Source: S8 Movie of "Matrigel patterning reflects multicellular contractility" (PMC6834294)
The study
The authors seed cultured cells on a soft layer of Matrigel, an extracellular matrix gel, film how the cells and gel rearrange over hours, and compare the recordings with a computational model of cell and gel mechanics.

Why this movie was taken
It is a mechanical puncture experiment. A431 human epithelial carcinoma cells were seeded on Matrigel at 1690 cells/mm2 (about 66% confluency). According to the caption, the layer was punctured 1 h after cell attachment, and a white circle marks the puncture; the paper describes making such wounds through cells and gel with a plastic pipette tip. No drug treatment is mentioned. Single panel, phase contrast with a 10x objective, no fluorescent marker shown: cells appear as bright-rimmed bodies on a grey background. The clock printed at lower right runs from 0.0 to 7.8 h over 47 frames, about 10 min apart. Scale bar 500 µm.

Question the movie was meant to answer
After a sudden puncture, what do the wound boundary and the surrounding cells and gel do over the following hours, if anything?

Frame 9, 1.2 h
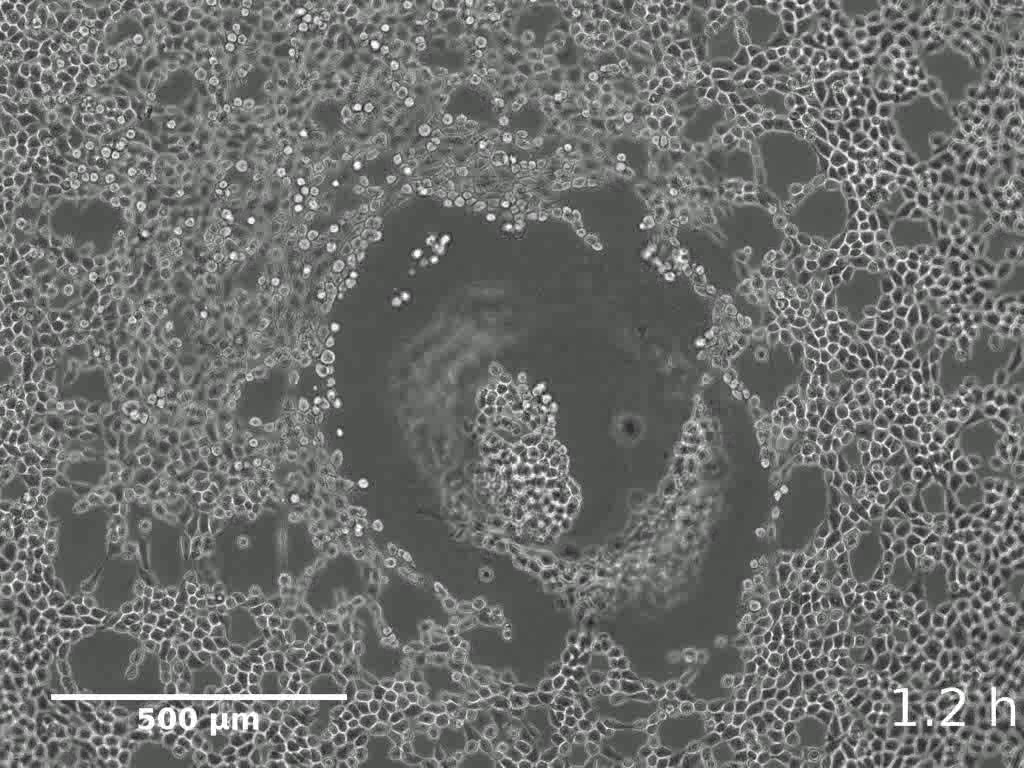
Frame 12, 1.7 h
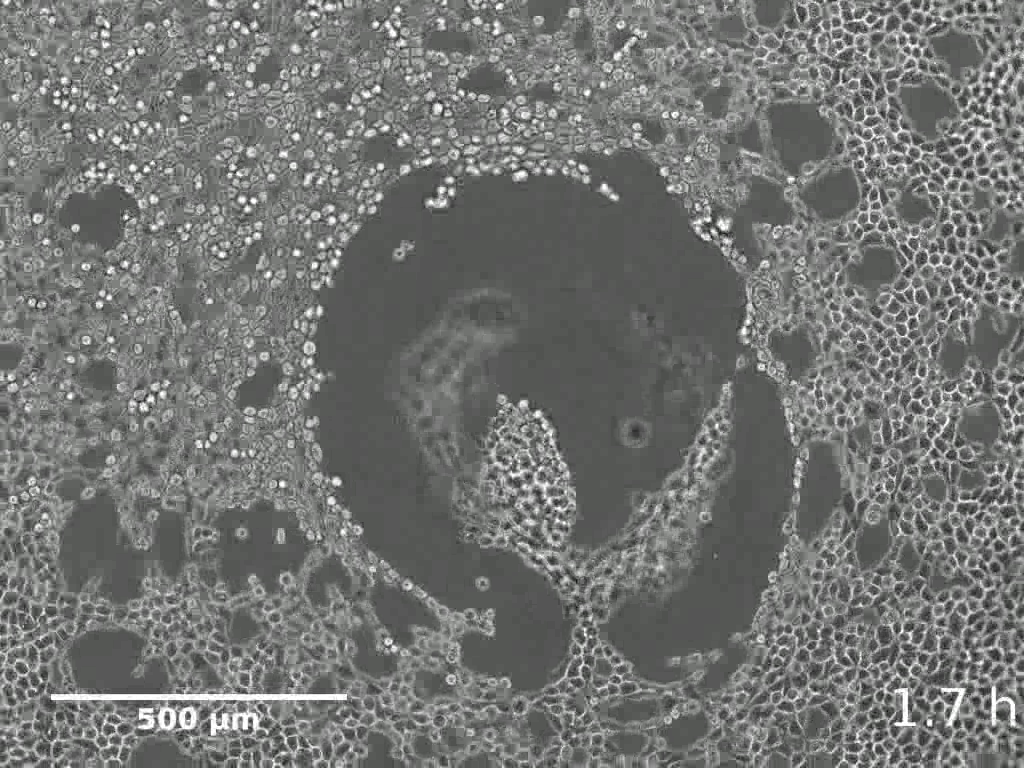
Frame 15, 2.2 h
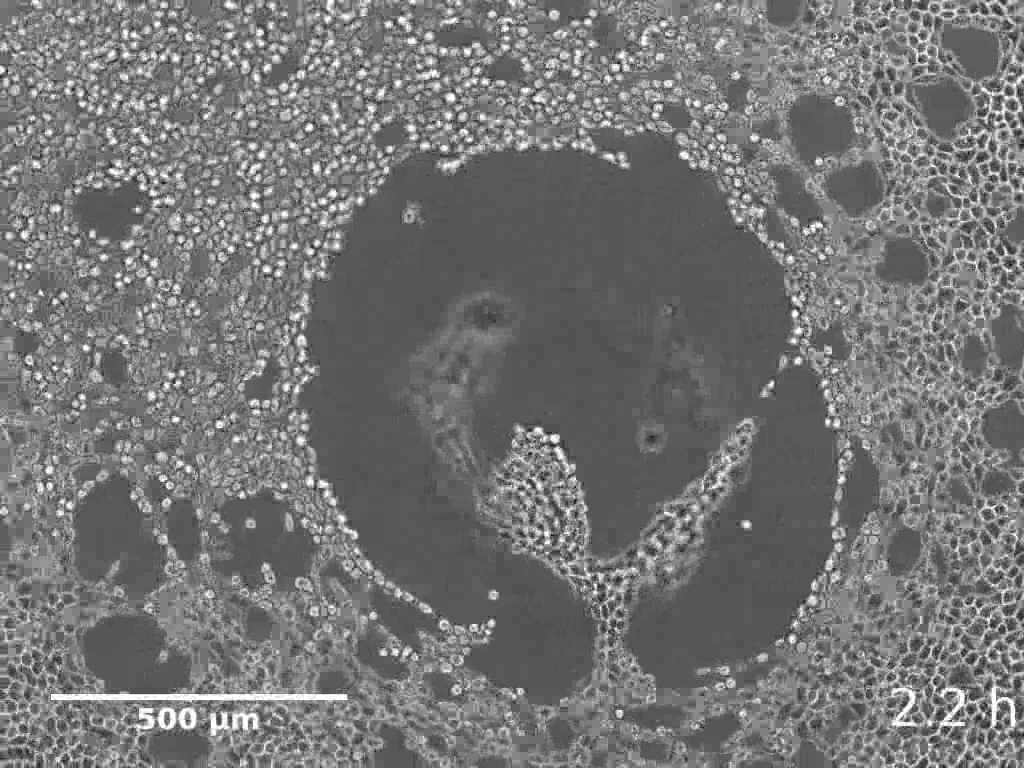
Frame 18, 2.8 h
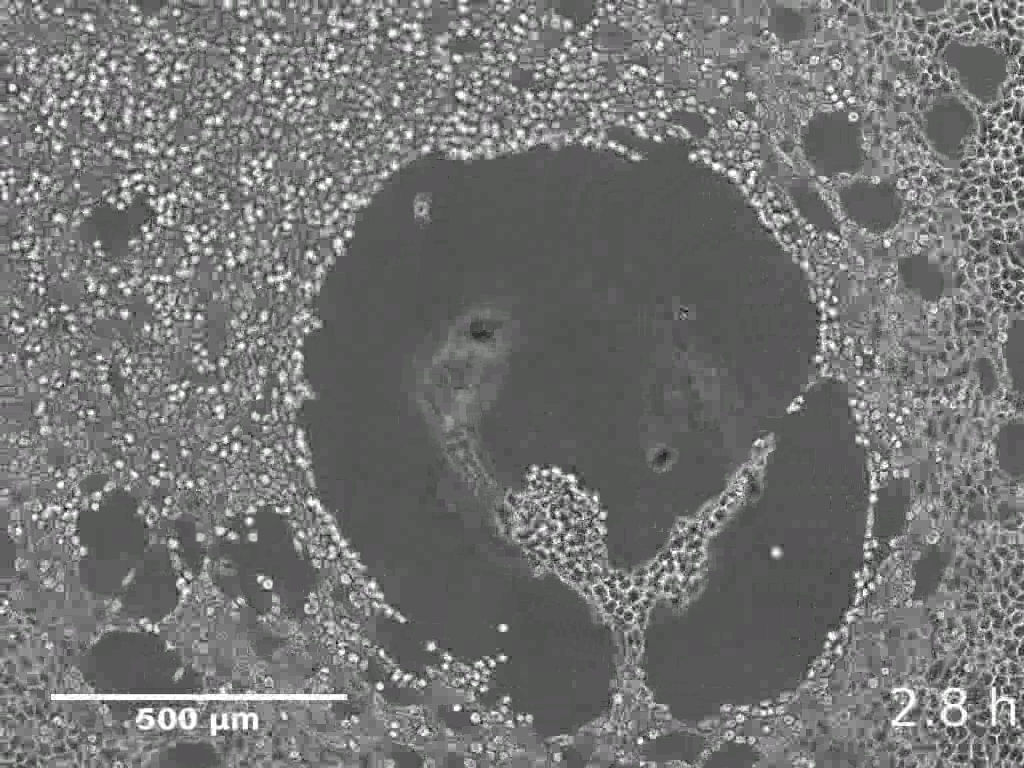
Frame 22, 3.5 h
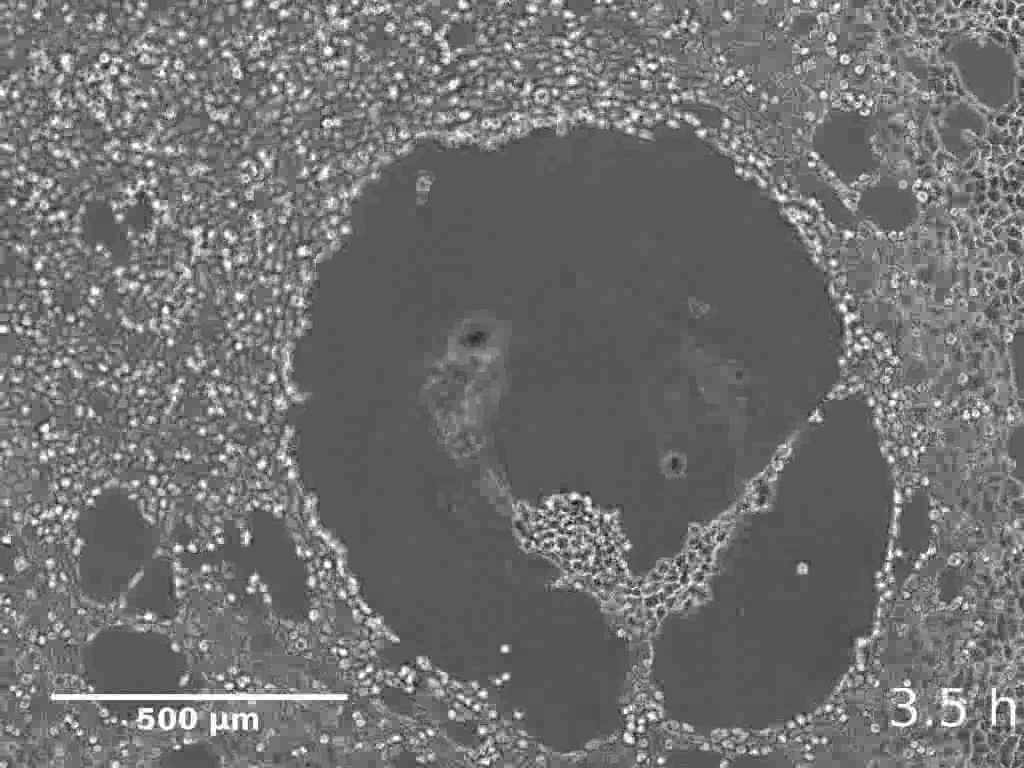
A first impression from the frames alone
One large uncut gap grows while smaller gaps nearby close. Seen: small gaps behind the rim narrow, split and vanish from 1.7 h onward, yet one larger uncut gap beyond the upper-right rim widens and rounds, about tripling in area by 4.9 h according to the notes. Inference: this looks like coarsening with a size threshold, where tension opens large holes and edge contraction or crowding shuts small ones. The growing gap is also farther from the wound and close to still-spread cells, so position or local stress may decide its fate rather than size.

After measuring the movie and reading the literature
Most uncut gaps close; a few grow
After a cell layer on soft gel is punctured, most of the small gaps already present around the wound vanish within four hours while a few farther from it grow, and in an uncut culture small gaps likewise shrink beside growing large ones.

The movie shows A431 cells on Matrigel with many small open patches already present when a pipette tip makes a large wound. The question was whether one large uncut gap grows while smaller ones close.

The growth is real. The upper-right gap can be followed without merger from 1586 px at 1.2 h to 4540 px at 4.9 h, a 2.9-fold rise; five segmentation settings give 2.8 to 3.2. Most others close: of 34 tracked, 25 are gone at 4.9 h and four are larger than at the start, one of them barely.

The description needs correction. Two lower-left gaps also grew. The tripling gap was not large at first: the neighbour touching it was larger (1957 px) and vanished, as did a 3793 px gap near the rim.

The size rule largely fails in this movie. Initial area is unrelated to change at frame 30 (rho -0.17, p=0.33). Over the next hour larger gaps seem to do better, but once gaps lost from the segmentation are left out, this survives at one of five starting frames. Distance does better: 0 of 18 gaps within 130 px of the wound were larger by frame 30, against three of eight beyond 200 px. Distance does not explain everything: one gap at 256 px closed while its neighbour grew.

The uncut culture S3 is clearer. There small gaps shrink (median hourly ratio 0.60, 0 of 4 grew) while all seven holes above 8000 px expand, and the size effect holds among survivors (rho 0.74). So closing of small gaps needs no wound, and matched size classes do not clearly shrink faster beside one. In one blebbistatin and one Y27632 field, small gaps mostly keep their size, which fits a role for contractility but is two fields with different starting patterns. The S9 control is the same recording as S3.

Seen: gap areas and fates. Inferred: that holes compete through tension. I tried to show compaction around closing gaps; ring strain predicted gap change, but the ring contains the gap, and a tissue-only measure showed nothing.

The source paper already says large holes grow faster, plots it (Fig 5B) and models a minimum size (Eq 2). Its puncture figure follows only the wound. I found no report of gaps shrinking. Elsewhere, epithelia close gaps below about 150 um and fail above (PMC4309897).

This is a modest case of known coarsening. Limits: one puncture movie, no matched uncut field, few survivors, many uncorrected correlations, uneven focus and compression.

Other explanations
1. Pure size threshold (first reader): about 0.05 for this movie. For: size classes behave differently in S3. Against: 1586 px grew while the touching 1957 px gap vanished; 3793 px near the rim lost; no relation of initial size to frame-30 change; survivors-only size effect mostly absent in S8.
2. Position or stress shielding by the wound: about 0.25. For: 0 of 18 near gaps larger at frame 30 against 3 of 8 far; distance effect outlasts the size effect. Against: small gaps shrink in S3 with no wound; the 1957 px gap at 256 px closed; at frames 9 and 15 hourly ratios for matched size classes in S8 (0.96, 0.80 for 1500-3000 px) resemble S3 (0.75-0.89), so no clear extra effect of the wound.
3. Neighbour competition: the upper-right gap widened as the gap touching it collapsed. Compatible with the best explanation; one pair.
4. Closure by cell spreading or edge purse-string: about 0.15. For: known for gaps below ~150 um. Against: the grower was about 77 um across while one that closed was about 118 um; no marker here.
5. Focus, compression or segmentation loss: about 0.05 for the main gap (five settings agree), substantial for the smallest gaps (4-7 of 14-34 lost per hour).

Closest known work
PMC6834294 (source; opened in passages, Figs 1, 3, 5, 6): nearest. Same cells and assay, size-dependent growth with a minimum size. Left as new: actual shrinkage of small gaps (its model gives zero growth) and the fate of uncut gaps around the wound.
PMC4309897 (opened, passages): HaCaT sheets always close 100 um non-adhesive gaps, close 150 um ones in ~20% of cases, 200 um ones not at all. Same: small close, large do not. Differs: patterned gaps; large ones do not grow.
PMC4133044 (opened, passages): simulated endothelial network with 'closure and bridging of lacunae'. Differs: model, no wound, no size comparison in the passage read.
PMC10008632 (opened, passages): contractile smooth-muscle sheets open holes; no gap closure found in passages.
PMC4571640 (opened, passages): MDCK on Matrigel deform the gel; no gap analysis found.
PMC5490010 (abstract opening only): dewetting theory for tunnels in single cells, line tension limits widening.

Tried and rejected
Initial-size threshold as sole rule: rejected. One-hour size effect in the wound movie: significant with lost gaps included at frames 9, 15, 18, 21, but among survivors only at frame 15, so withdrawn as main support. Merger as source of the tripling: none found. Segmentation choice: stable. Local compaction from image-correlation rings: rejected as proof because the ring contains the gap and the tissue-only version is null. S9 control as an independent repeat: rejected, same recording as S3. S6 as control: no gaps. Search for the classic vasculogenesis-remodelling model did not return it; not cited. Not run: a matched unpunctured field, graded holes.

